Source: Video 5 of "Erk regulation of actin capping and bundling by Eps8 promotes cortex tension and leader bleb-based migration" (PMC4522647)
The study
The authors use human A375 melanoma cells (B-Raf V600E), placed in a non-adhesive, confined space, to ask whether Eps8, a protein that both caps and bundles actin filaments, and its regulation by the kinase Erk affect the actin cortex, membrane blebs and cell movement.

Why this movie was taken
It tests the capping activity of Eps8. Endogenous human Eps8 is depleted by siRNA and the cell expresses mouse Eps8 carrying V689D/L693D, mutations that block actin capping (label "Eps8 dcap"). This protein is fused to the green fluorescent protein Emerald; the single channel is shown in grey, brighter where there is more of the tagged protein. The cell lies between uncoated glass and an agar pad. Single panel, spinning disk confocal; the caption gives the plane as ventral. The printed clock runs from 0 to 600 min over 121 frames, so about 5 min per frame. Scale bar 5 µm.

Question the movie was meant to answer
How do the shape, blebs and position of a confined cell, and the distribution of the tagged protein, behave over time when Eps8 cannot cap actin?

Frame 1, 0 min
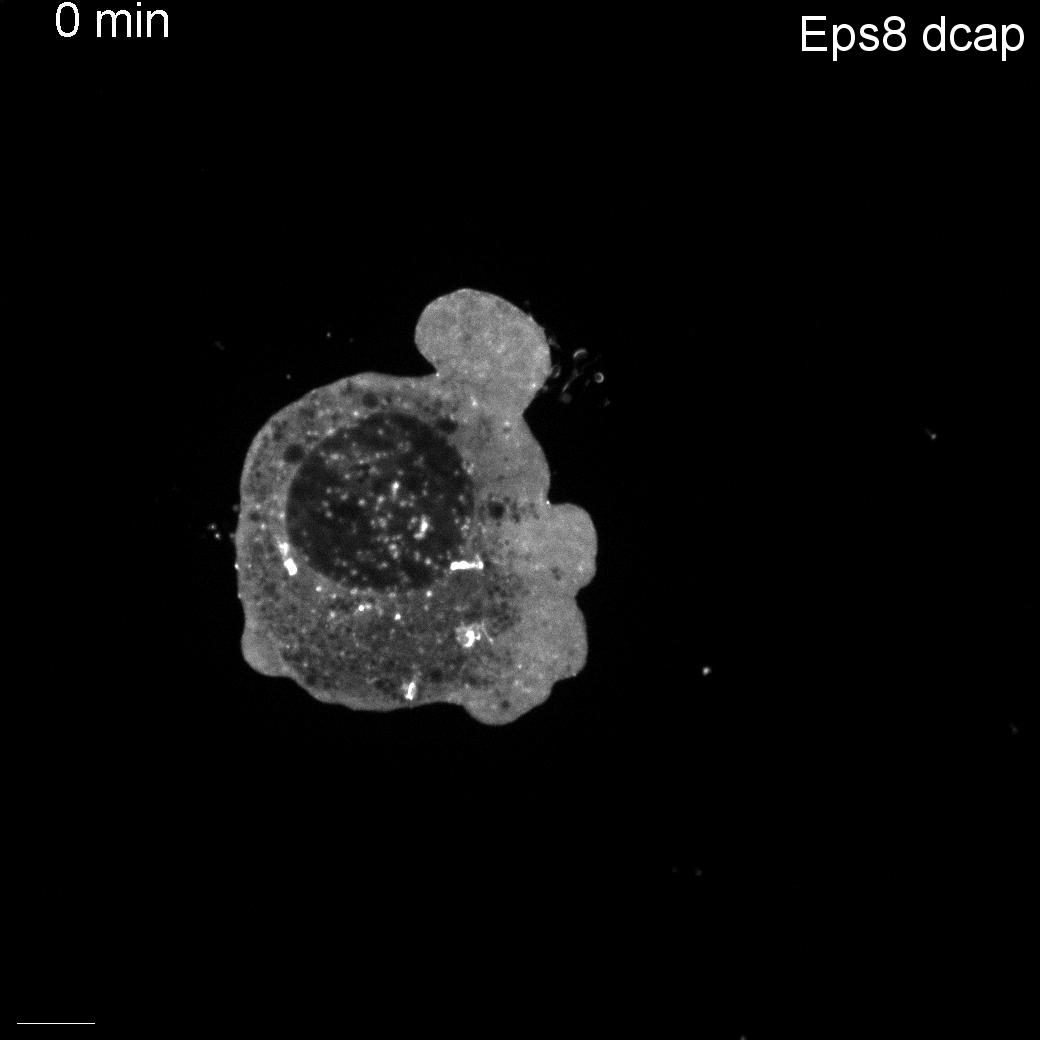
This melanoma cell is squeezed between glass and agar with nothing to grip, so its shape depends largely on its actin cortex, the thin myosin-contracted actin layer under the membrane. In confined cells generally, cortical tension pressurizes the cytoplasm. Where membrane detaches from the cortex or the cortex tears, cytoplasm pushes out a bleb, which normally retracts once a new cortex assembles and contracts. Other work shows that one large, persistent bleb can lead migration without adhesion. Eps8 can cap filament barbed ends, limiting their growth, and bundle filaments. Here the replacement Eps8 cannot cap, so the movie asks which cortical and bleb behaviours survive without that activity.

The cell is already blebbing and polarized: several blebs crowd one flank, and the largest, about 8 µm across, bulges through a narrower neck, while the opposite side is mostly smooth. The blebs hold even, vesicle-poor cytosol, whereas organelles, seen as dark holes, stay in the cell body. Eps8 dcap is mostly diffuse and low in the nucleus, with only a faint, patchy rim at the cell edge. It also concentrates in puncta and a few short, thick rods, possibly bundled actin or protein aggregates. The puncta across the nuclear area may lie in the ventral cortex beneath it. One frame cannot show whether any bleb is growing or retracting.

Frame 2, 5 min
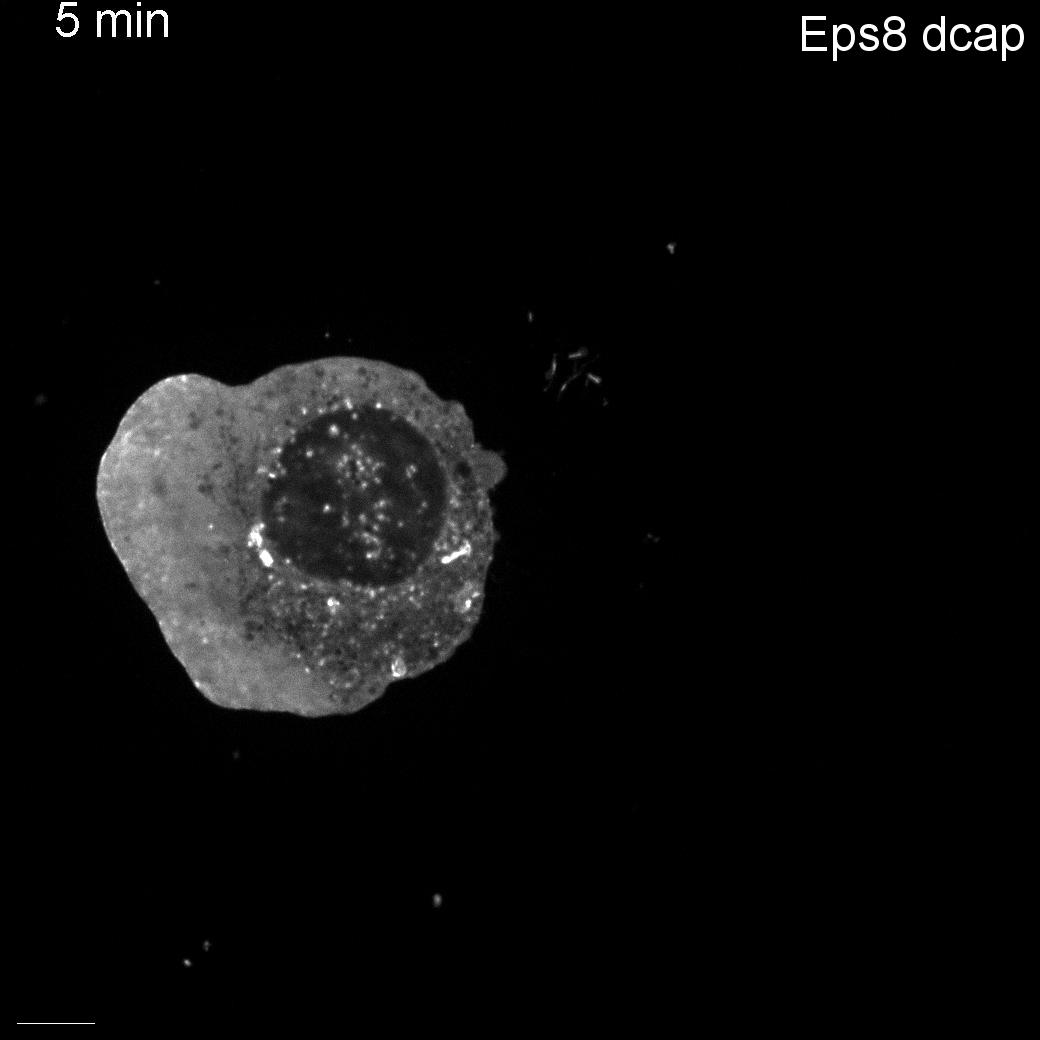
The cell has reversed its bleb polarity within 5 min, so the asymmetry in the first frame was transient. The crowded flank has lost its large blebs, including the narrow-necked one, leaving a ragged margin with one small bleb. Meanwhile the formerly smooth flank has pushed out a broad bleb, reaching about 9 µm beyond the old edge. Probably cortex reassembled and contracted around the old blebs, and the displaced cytosol escaped where the opposite cortex tore or detached; the 5 min gap hides which came first. The cell can therefore still retract blebs while expressing non-capping Eps8.

Mainly cytosol has been redistributed: the nucleus moved only 1–2 µm toward the new bleb. A loose belt of organelles marks the bleb's base, with a few already inside. Eps8 dcap fills the bleb diffusely, with a thin, patchy rim that may report new cortex. The thick rods kept roughly their places around the nucleus, so they are long-lived structures carried with the cell body.

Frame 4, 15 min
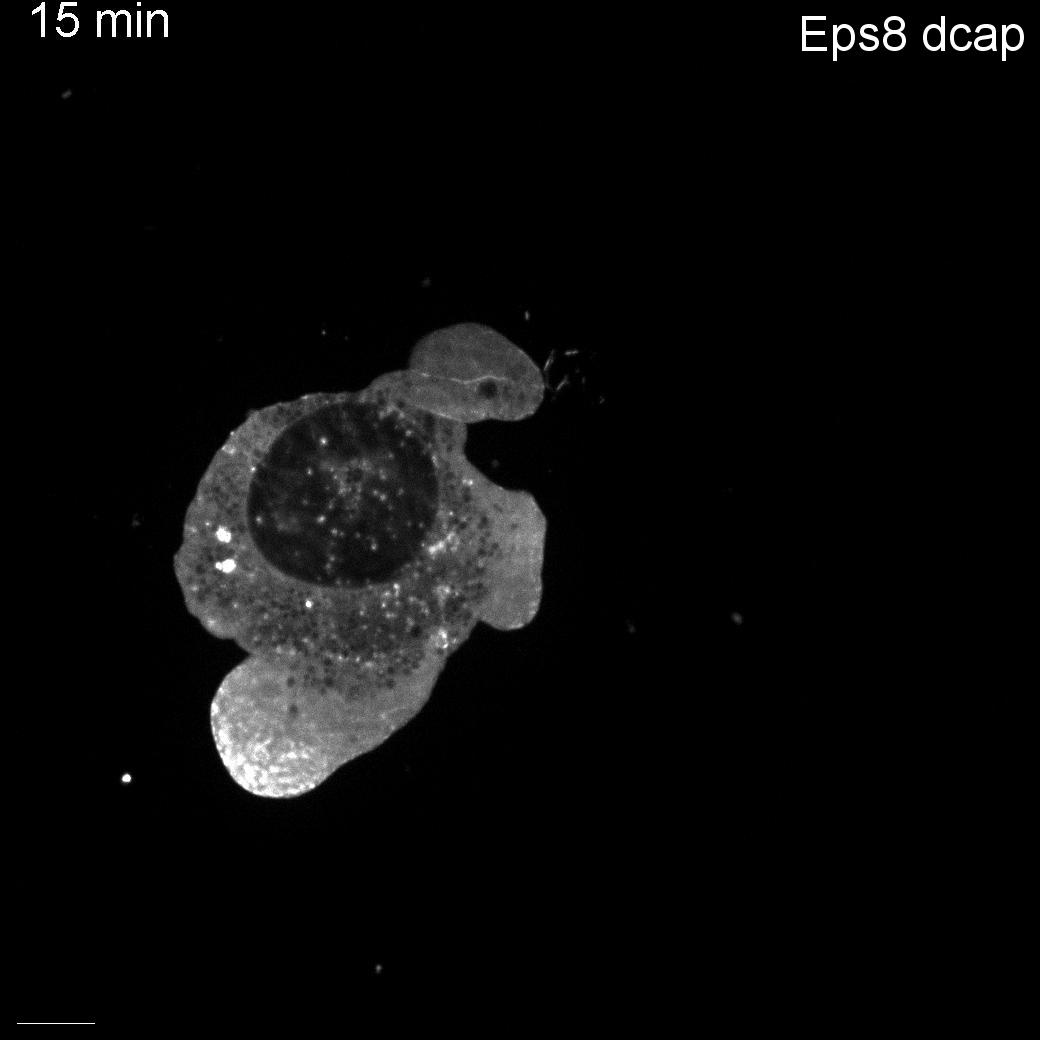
The cell keeps replacing blebs at new sites instead of holding one leading bleb. By 10 min the broad bleb had drawn in and filled with organelles while an elongated bleb escaped nearby; by 15 min the broad bleb's edge is about 5 µm back and two more blebs have opened on the opposite flank. Retraction probably pushes cytosol toward weaker cortex. The nucleus shifts under 1 µm, so this activity yields little net movement.

The bleb beside the top of the nucleus is crossed by a thin Eps8 dcap line, as the elongated one was at 10 min. These are probably old cortex left behind as membrane detached and ballooned past it. That elongated bleb, or a successor there, now lacks the line and carries a dense Eps8 dcap mesh at its tip, probably rebuilt cortex. Losing capping therefore does not prevent cortical enrichment.

Both rod structures stay beside the nucleus: the pair on the first bleb's side as rounder clumps, the opposite one dimmer but still compact and in place, probably slightly out of focus.

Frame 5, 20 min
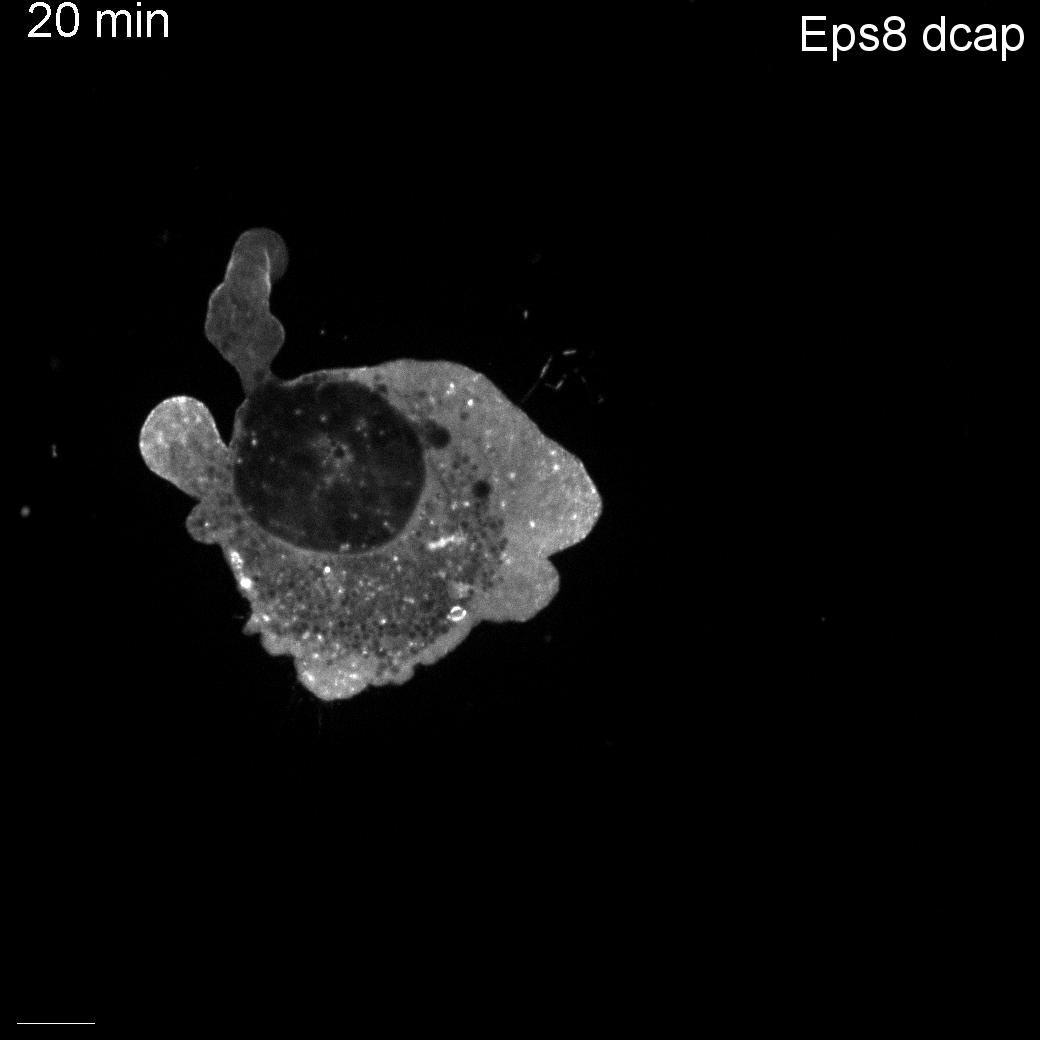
The bleb that built a dense Eps8 dcap mesh has withdrawn: its tip lies about 6 µm nearer the body, leaving a scalloped margin with brighter patches. That supports reading the mesh as contractile cortex, and shows retraction still works without capping. Faint threads beyond the margin may be retraction fibres.

Displaced cytosol probably fed two outlets. Opposite, the separate blebs gave way to one broad, organelle-poor protrusion reaching about 3.5 µm farther. Beside the nucleus, two new blebs opened: a rounded one with an Eps8 dcap rim and patches, and a narrow-necked, multi-lobed one about 10 µm long. A bright line separates the latter's tip from a dimmer bulge, probably cortex breached or shed by a second expansion from the first bleb.

The nucleus moved about 2 µm away from the retracted bleb, but competing blebs still give no single leading edge. The compact rod on the broad protrusion's side is brighter again, which fits a return to focus and a long-lived structure.

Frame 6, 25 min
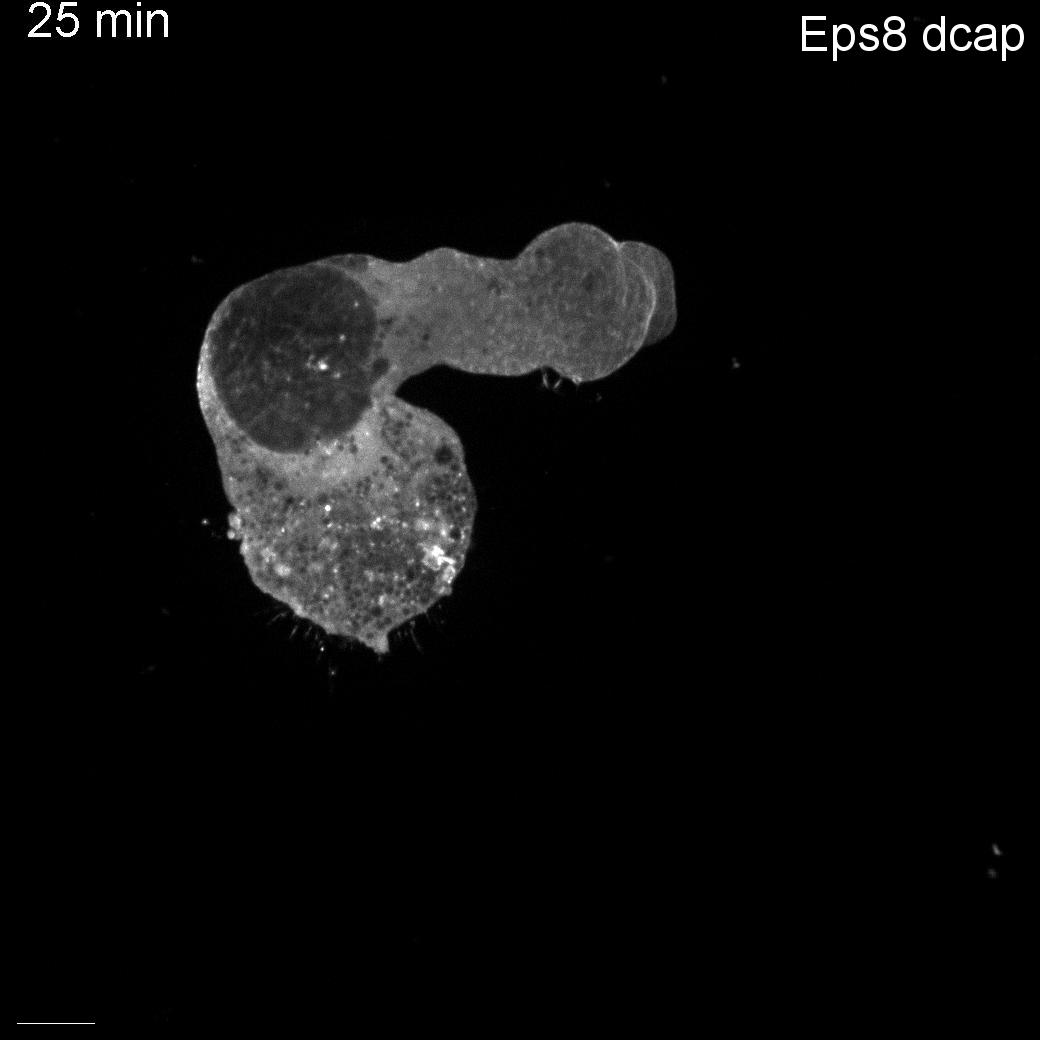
The cell has consolidated its competing blebs into one dominant protrusion, about 19 µm long and 7 µm wide, leaving the nucleus at its base. Both blebs beside the nucleus are gone, and the opposite broad protrusion has drawn in or been reshaped into the new one. Contraction of the body probably drove cytosol through this single outlet, since organelles stayed packed behind and few entered it.

Nested Eps8 dcap arcs at the tip, with a dimmer lobe beyond, suggest repeated expansion past older cortex and strengthen that reading of the earlier lines. Elsewhere, Eps8 dcap brightens the edge beside the nucleus, and the rod material gathers in a clump near the rear flank.

The nucleus shifted about 7 µm, its largest move yet, while the rear margin withdrew about 3 µm, leaving fine threads, probably retraction fibres. Because the nucleus moved mostly sideways to the protrusion, this is repolarization more than proven migration. Whether this large bleb persists is the next test.

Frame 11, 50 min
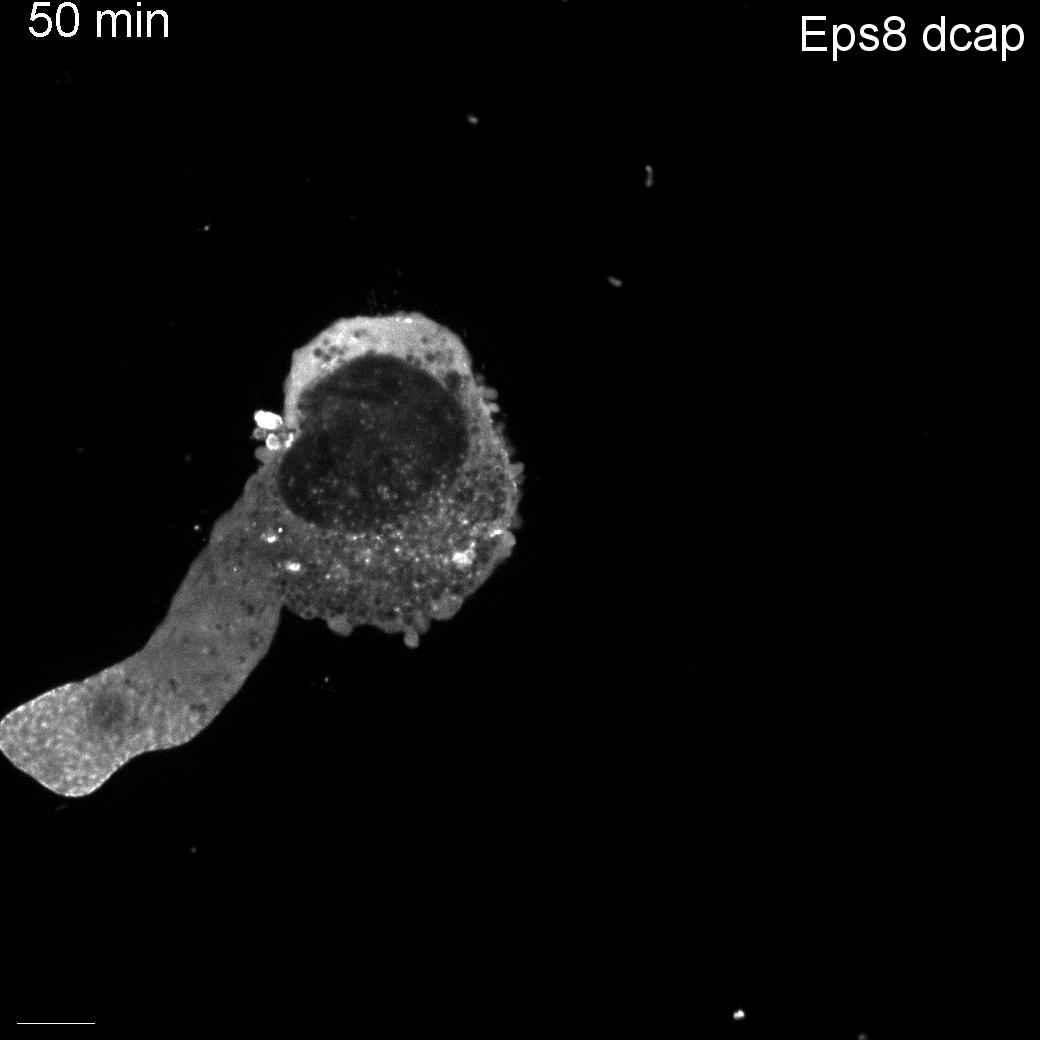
The dominant bleb failed the persistence test: over about 15 min it shortened, broadened and wrapped back around the nucleus as a smooth, organelle-poor cap. The nucleus had first advanced about 5 µm toward it, but the body did not follow far, so this bleb did not become a stable leading edge.

As it withdrew, roughly 1–2 µm blebs spread along the body margin, strongest at 40 min. Probably the contracting cortex was failing at many weak points while pressure lacked a large outlet. At 45 min several narrow-necked blebs opened on the flank opposite the old protrusion; by 50 min one protrusion, at least 22 µm long and reaching the field edge, had replaced them. The nucleus has backed out of the shrinking cap and now bulges toward the new base, consistent with flow into it.

Eps8 dcap forms a mesh and patchy rim at the new tip, probably cortex already rebuilding. It also marks very bright clumps where an oval bleb stood, likely its collapsed remnant.

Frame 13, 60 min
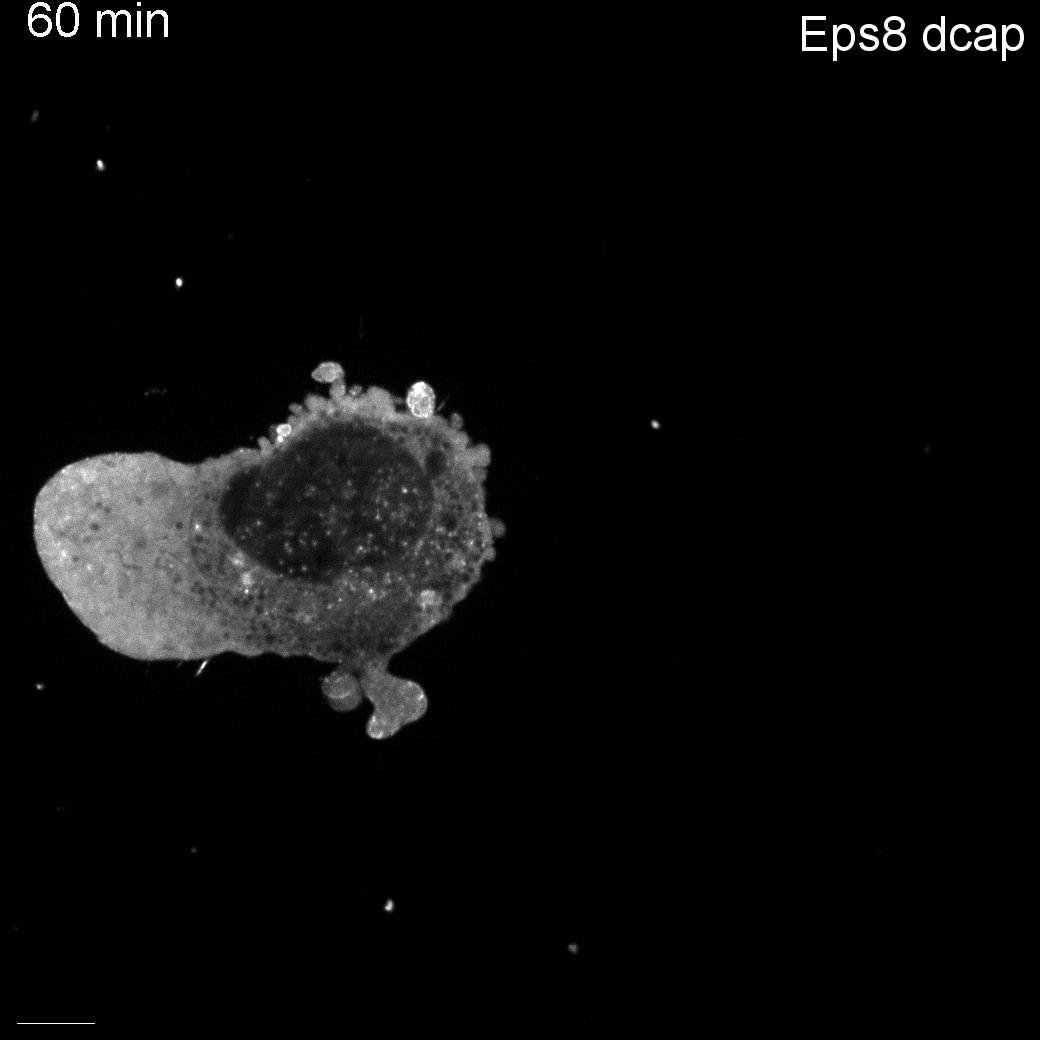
The cell has turned its long protrusion into a short, broad bleb while the body advanced toward it. The bleb shortened to about 17 µm by 55 min and 11 µm by 60 min, widened from 7 to 13 µm, and swung partway around the body. The nucleus moved about 5 µm toward its base. The old cap's edge withdrew a similar distance and broke into small blebs, so this is clearer body displacement than before, though the bleb tip fell back.

The dense Eps8 dcap mesh still filled the tip at 55 min; by 60 min the bleb is mostly diffuse with sparse patches. Probably that cortex contracted and disassembled, or the membrane expanded past it; a focus change could contribute.

Competing outlets persist: two narrow-necked blebs opened on a neighbouring flank, one crossed by a line that is probably older cortex. The bright clumps shrank to a small ring, consistent with resorption, while two small Eps8 dcap-rich blebs now stand on the rear margin.

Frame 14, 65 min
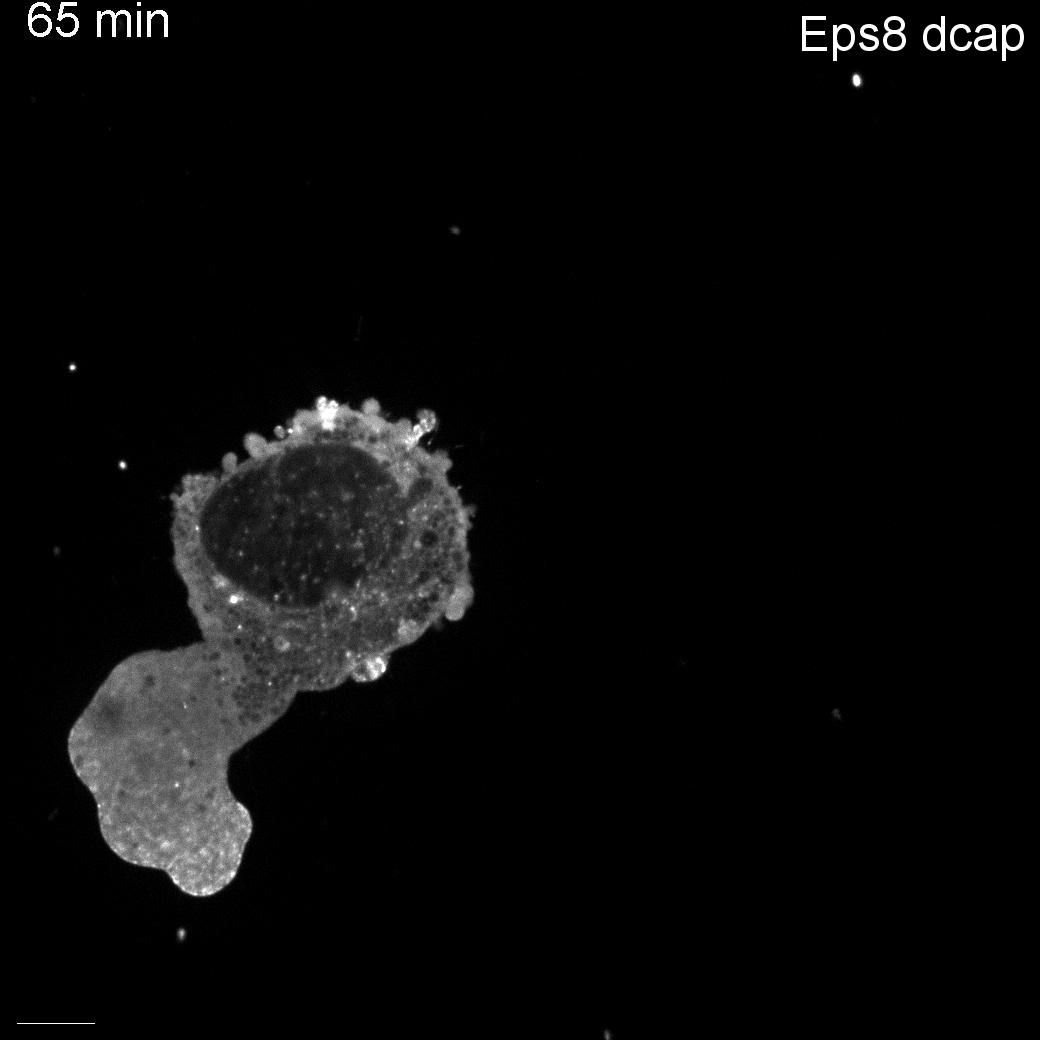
The cell has redirected its large bleb rather than keeping it as a fixed leading edge. The old bleb's site has emptied back to the body margin, and a protrusion about 18 µm long and 10 µm wide now leaves the adjacent flank at a steep angle to it. The bleb probably pivoted, its cytosol emptying through newly weakened cortex beside its base as the old side contracted, but 5 min sampling cannot separate this from full retraction and a new bleb. Organelles crowd the new base, and the nucleus shifts only about 2 µm toward it.

Eps8 dcap forms a patchy mesh and rim at the lobed tip, while the proximal bleb stays mostly diffuse. Cortex is probably rebuilding there, and the lobes suggest local secondary expansions. An earlier dense tip mesh preceded withdrawal.

The two narrow-necked blebs have gone, leaving an Eps8 dcap-rich knot, and the rear blebs have shrunk into similar clumps, further support for collapse concentrating cortical material.

